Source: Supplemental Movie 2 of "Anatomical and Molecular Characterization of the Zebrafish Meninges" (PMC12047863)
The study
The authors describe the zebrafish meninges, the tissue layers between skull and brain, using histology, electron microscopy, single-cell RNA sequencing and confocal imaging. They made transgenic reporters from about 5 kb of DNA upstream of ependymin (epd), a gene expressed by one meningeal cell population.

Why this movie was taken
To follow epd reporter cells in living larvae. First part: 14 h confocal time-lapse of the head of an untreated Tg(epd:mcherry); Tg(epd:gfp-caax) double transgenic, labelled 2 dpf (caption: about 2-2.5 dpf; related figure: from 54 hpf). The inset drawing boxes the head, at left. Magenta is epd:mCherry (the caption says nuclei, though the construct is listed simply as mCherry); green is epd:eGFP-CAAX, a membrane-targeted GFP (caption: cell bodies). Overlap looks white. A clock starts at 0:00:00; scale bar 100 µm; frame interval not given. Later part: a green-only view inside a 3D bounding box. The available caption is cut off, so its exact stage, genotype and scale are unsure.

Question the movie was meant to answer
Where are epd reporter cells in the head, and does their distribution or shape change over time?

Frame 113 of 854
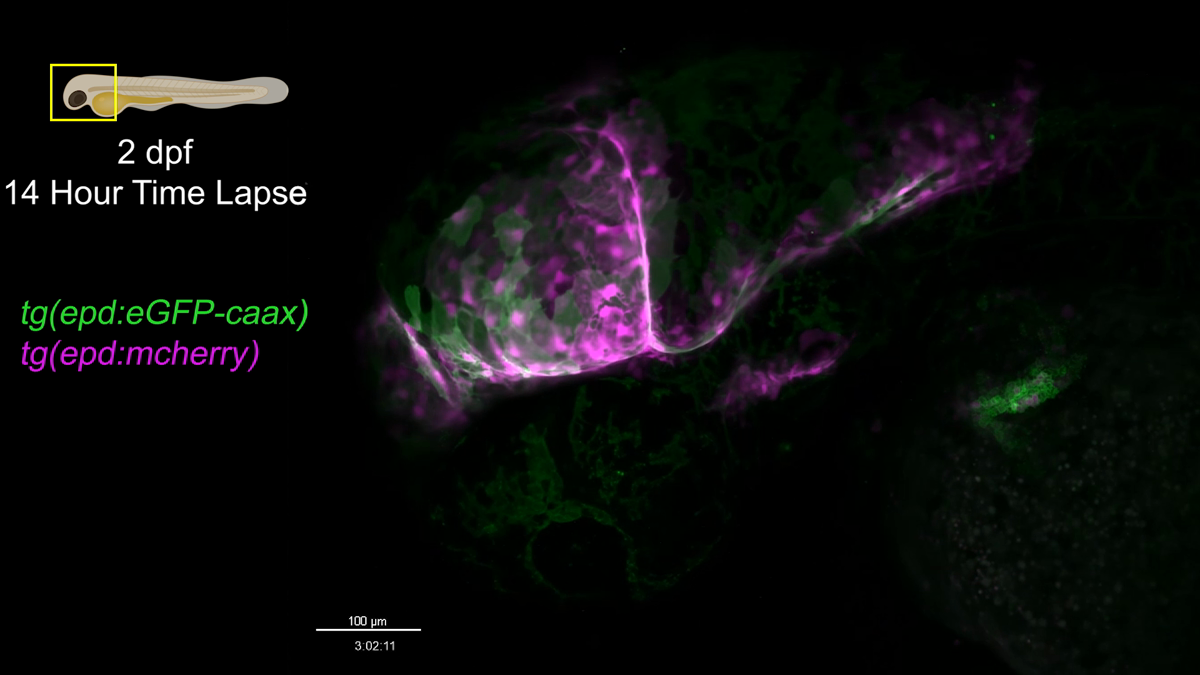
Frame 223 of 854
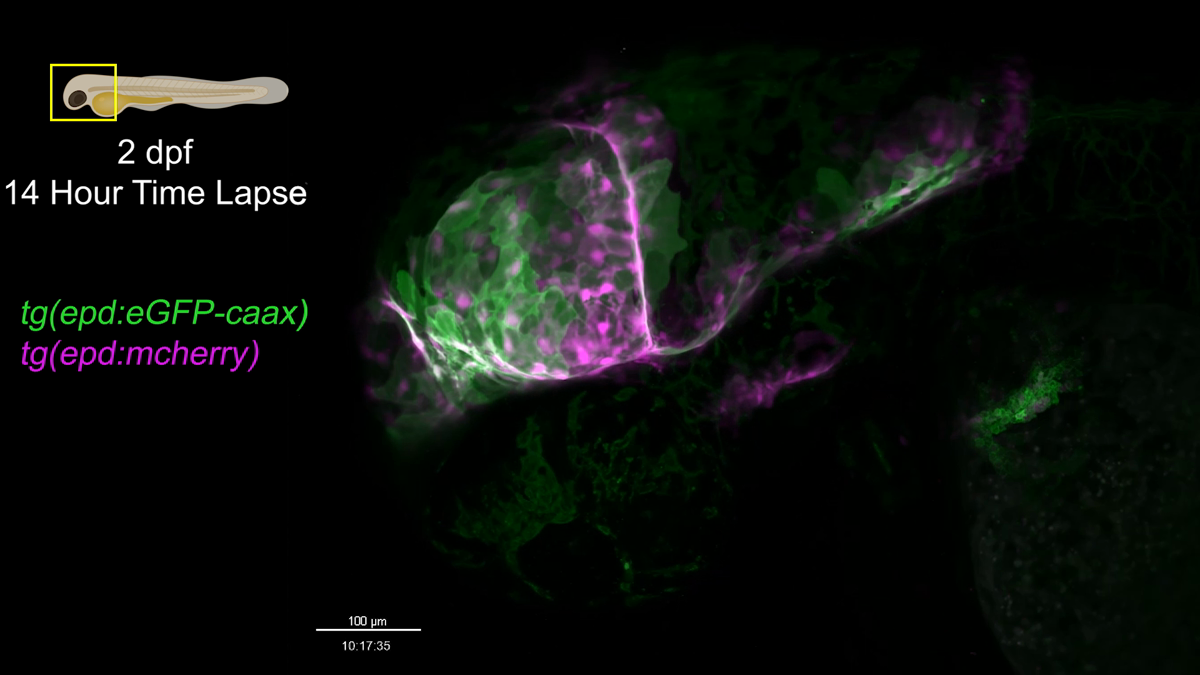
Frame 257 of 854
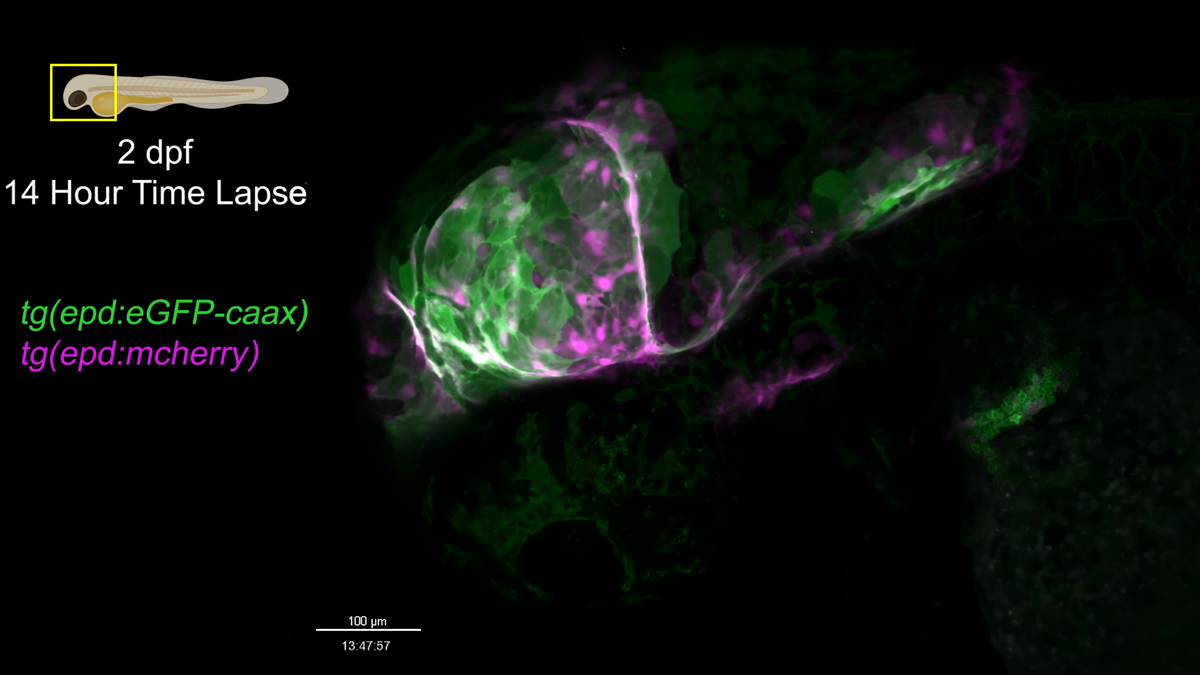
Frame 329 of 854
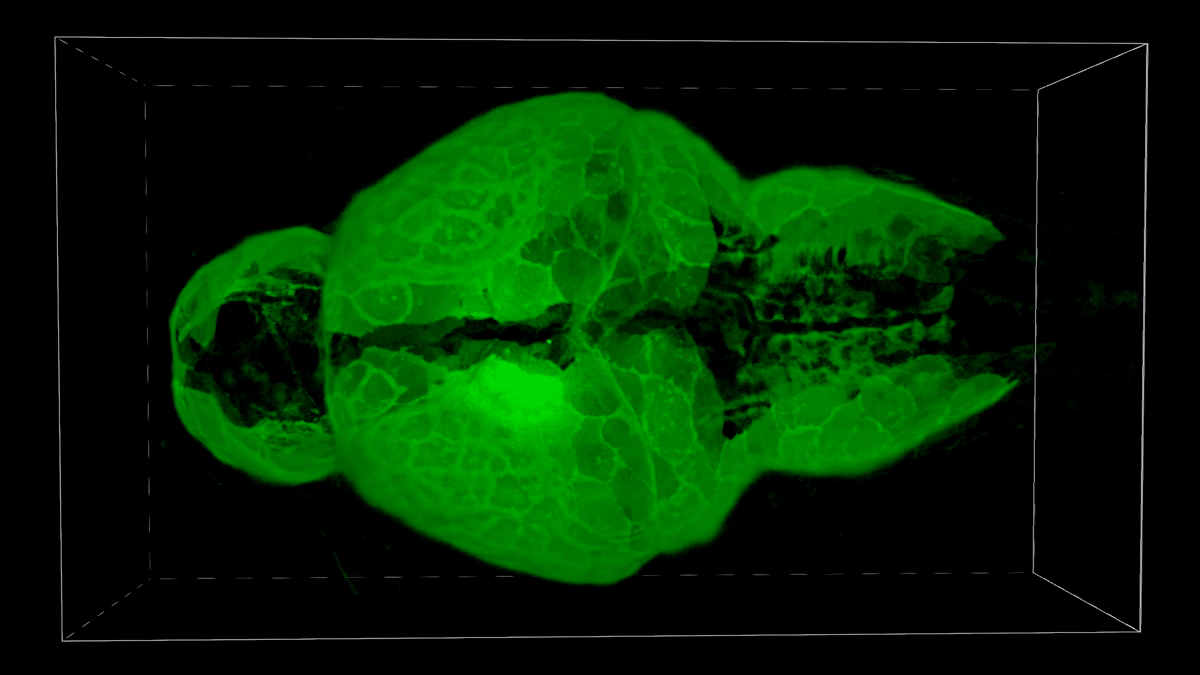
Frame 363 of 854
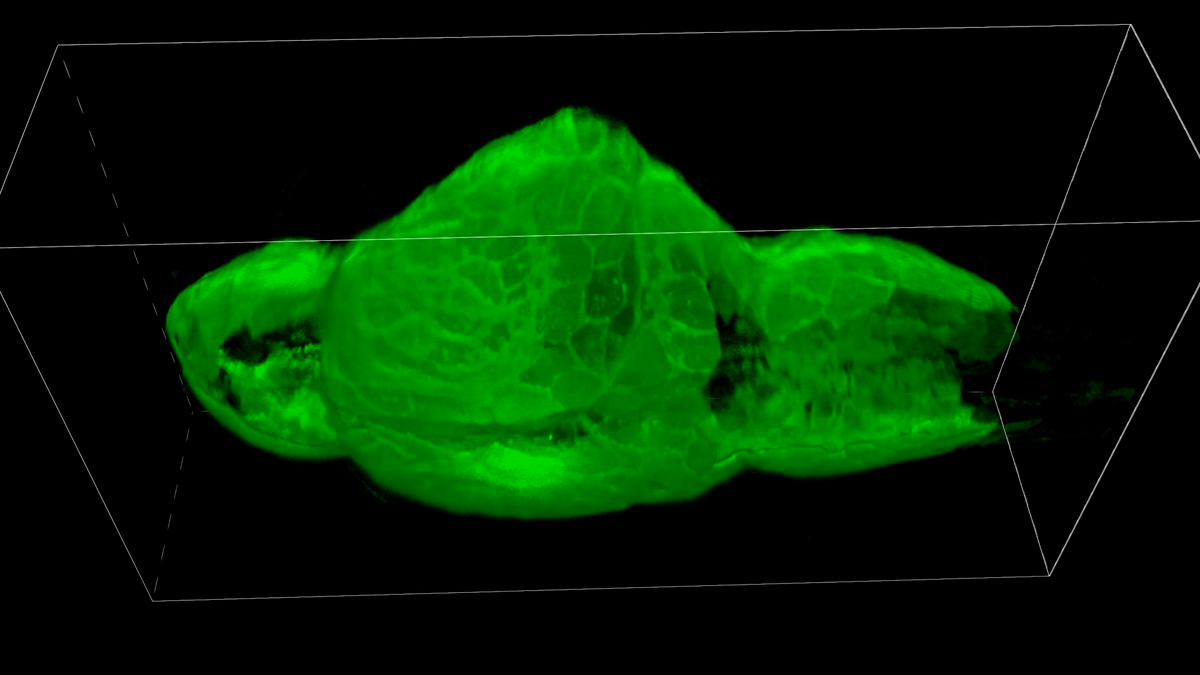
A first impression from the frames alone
A few very large, jagged-edged cells may form a free front that advances backward from the groove. Seen: the strip behind the groove is narrow at frame 1. By frames 195-257 it is a broad lobed sheet dorsally, with a serrated GFP-rich cell or cells lower down. Earlier measurements put the dorsal edge at about 27 to nearly 70 µm from the groove line, while the groove itself stays put. Only the outward, rear-facing border is serrated; the border on the groove side is smooth. At 5 dpf, in a separate volume, broad flat cells behind the groove end at a rear edge over the probable cerebellum. Inference: cover could spread as a leading edge of a few large cells, rather than by even growth of the tectal sheet. Rising GFP that reveals cells already there, or rotation of the growing brain, remain alternatives.

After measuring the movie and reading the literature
Jagged "free edge" starts as a cell boundary
In one zebrafish larva, the jagged rear edge of bright cells behind the midbrain groove starts not as the free front of a spreading sheet but as a border with faintly labelled neighbours; part of it then shifts about 8-14 micrometres over 14 hours, toward or over those neighbours.

What could not be tested comes first. Deciding whether a cell sheet has a free front needs a ubiquitous membrane label, tracked single cells and separate z planes. This is one larva, seen as a projected, compressed two-reporter video, and no other movie listed covers this age.

The claim was that a few very large, jagged cells behind the midbrain-hindbrain groove form a free front that advances backward.

Part of the description holds. The dorsal dome extends from about 28 to 72 µm behind the groove at one row. In the toothed, GFP-rich strip below it, the rear border shifts back 8-14.5 px, about 8-14 µm, in all 11 rows measured between y 200 and 250, but by only -3 to +4 px in the 7 rows below. Sample drift is not the reason.

"Free" does not hold at the start. Faint mCherry cells with their own outlines lie directly behind the border from the first frame: in 18 of 18 rows at the first stack and 426 of 432 rows over the first 24 stacks. Under one common rule, such signal lies beyond the jagged border in 377 of 432 rows but beyond the ventral hindbrain border in 58 of 454; the dome border was a poor early control, 52 of 105. The signal is a plateau, not a decaying halo. The teeth are there at frame 1 and look like cell corners. The cells are not unusually large by eye.

Evidence against this reading grows late. In the last 13 stacks the faint signal is found in only 128 of 234 rows, and the faint zone has narrowed from 24 to 4 px. Its outer limit moves forward in 14 of 18 rows, but it is fading: red in a fixed patch falls from 8 to 2 while green rises from 12 to 27. So bright cells may overtake faint ones, or faint ones may lose red and gain green. These are not separated here. That the faint cells are the same type is inferred from the promoter.

Reshaping of the brain may add to this: the hindbrain-side cluster moves toward the groove.

The source paper says these cells migrate dorsally over and around the brain and shows the same series, toothed strip included, in Fig. 6H-L; Fig. 6E,G show mCherry cells behind the groove at 5 dpf. The nearest other paper, PMC11220022, reports epd-positive cells covering the tectum from 2 dpf and a framework at the midbrain-hindbrain junction by 60 hpf. What is left is one detail in one animal, so the score is low.

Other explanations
1. True leading edge of a few large cells into uncovered surface. For: 8-14 px advance in 11 of 18 rows; dim signal often absent ahead of it late (106 of 234 rows). Against: the dim zone ahead at the start, 18 of 18 rows; 7 of 18 rows barely move; the tooth retracts. About 0.1.
2. Bright cells overtake or displace dim neighbours. For: bright border moves back while the dim zone's outer limit does not advance in most rows, so the zone narrows from 24 to 4 px. Against: dimming and GFP switch-on look the same; R of a fixed patch falls 8 to 2 and its G rises 12 to 27. About 0.25.
3. Rising GFP and falling mCherry change what is visible. For: strip G 39 to 70, R 44 to 32. Against: some outlines change shape. Contributes, about 0.6.
4. Brain reshaping. For: the lateral hindbrain cluster moves toward the groove (y240, 720 to 704 px from frame 45); hindbrain background shifts about 8 px forward, groove about 1, ear-ventral region within 0.5. Against: does not by itself explain the dorsal dome. Part-cause, about 0.6.
5. Dim zone is blur from the groove. Against: plateau, outlines and the ventral-border control. About 0.07.
6. Dorsal dome really spreads. For: 28 to 72 µm; past its rear edge at y 100-125 little dim signal late, 2/78. Against: dim cells lie ahead at y 140-190; one nucleus-like spot goes back then forward (by eye). Possible, and in line with the authors' dorsal migration.
Part-causes overlap, so these do not sum to 1.

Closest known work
Nearest opened: PMC12047863 (source): same movie; reports dorsal migration of LBCs; does not describe the jagged border or dim neighbours.
PMC11220022 (opened in passages, not its figures or movies): epd-positive mLSCs, apparently the same population; a membrane structure covers the tectum from 2 dpf, a lateral framework at the midbrain-hindbrain junction forms by 60 hpf, and at 5 dpf flat cells look partly stacked. Same: flat, overlapping epd cells at about this age and site. Differs: the passages read describe no border behind the groove. It also saw epd cells from the 18-somite stage, earlier than the source's 54-60 hpf.
PMC9266167 (abstract opening only): meningeal repair after tectal injury, not development.
Left as new: only the detail that dim-reporter cells lie behind the bright strip, in one animal.

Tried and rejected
Whole-frame drift as the cause: ear-ventral region within 0.5 px over 14 h. Groove blur: unlikely, plateau profiles and control border. A first version of the ventral control crashed and was rerun. Strip area by threshold (1,883 to 3,797 µm2): not used, thresholds were set per frame and the mask depends on falling mCherry. Automatic positions at y160 (groove, one stack) and y290 were unstable. Pooled background p99 may include the annotation arrow; per-stack medians used instead. My earlier statement that the outer dim limit simply stays put is narrowed: in most rows it moves forward, and the measure depends on fading signal. Counts are rows x stacks in one animal, so neighbouring values are not independent.

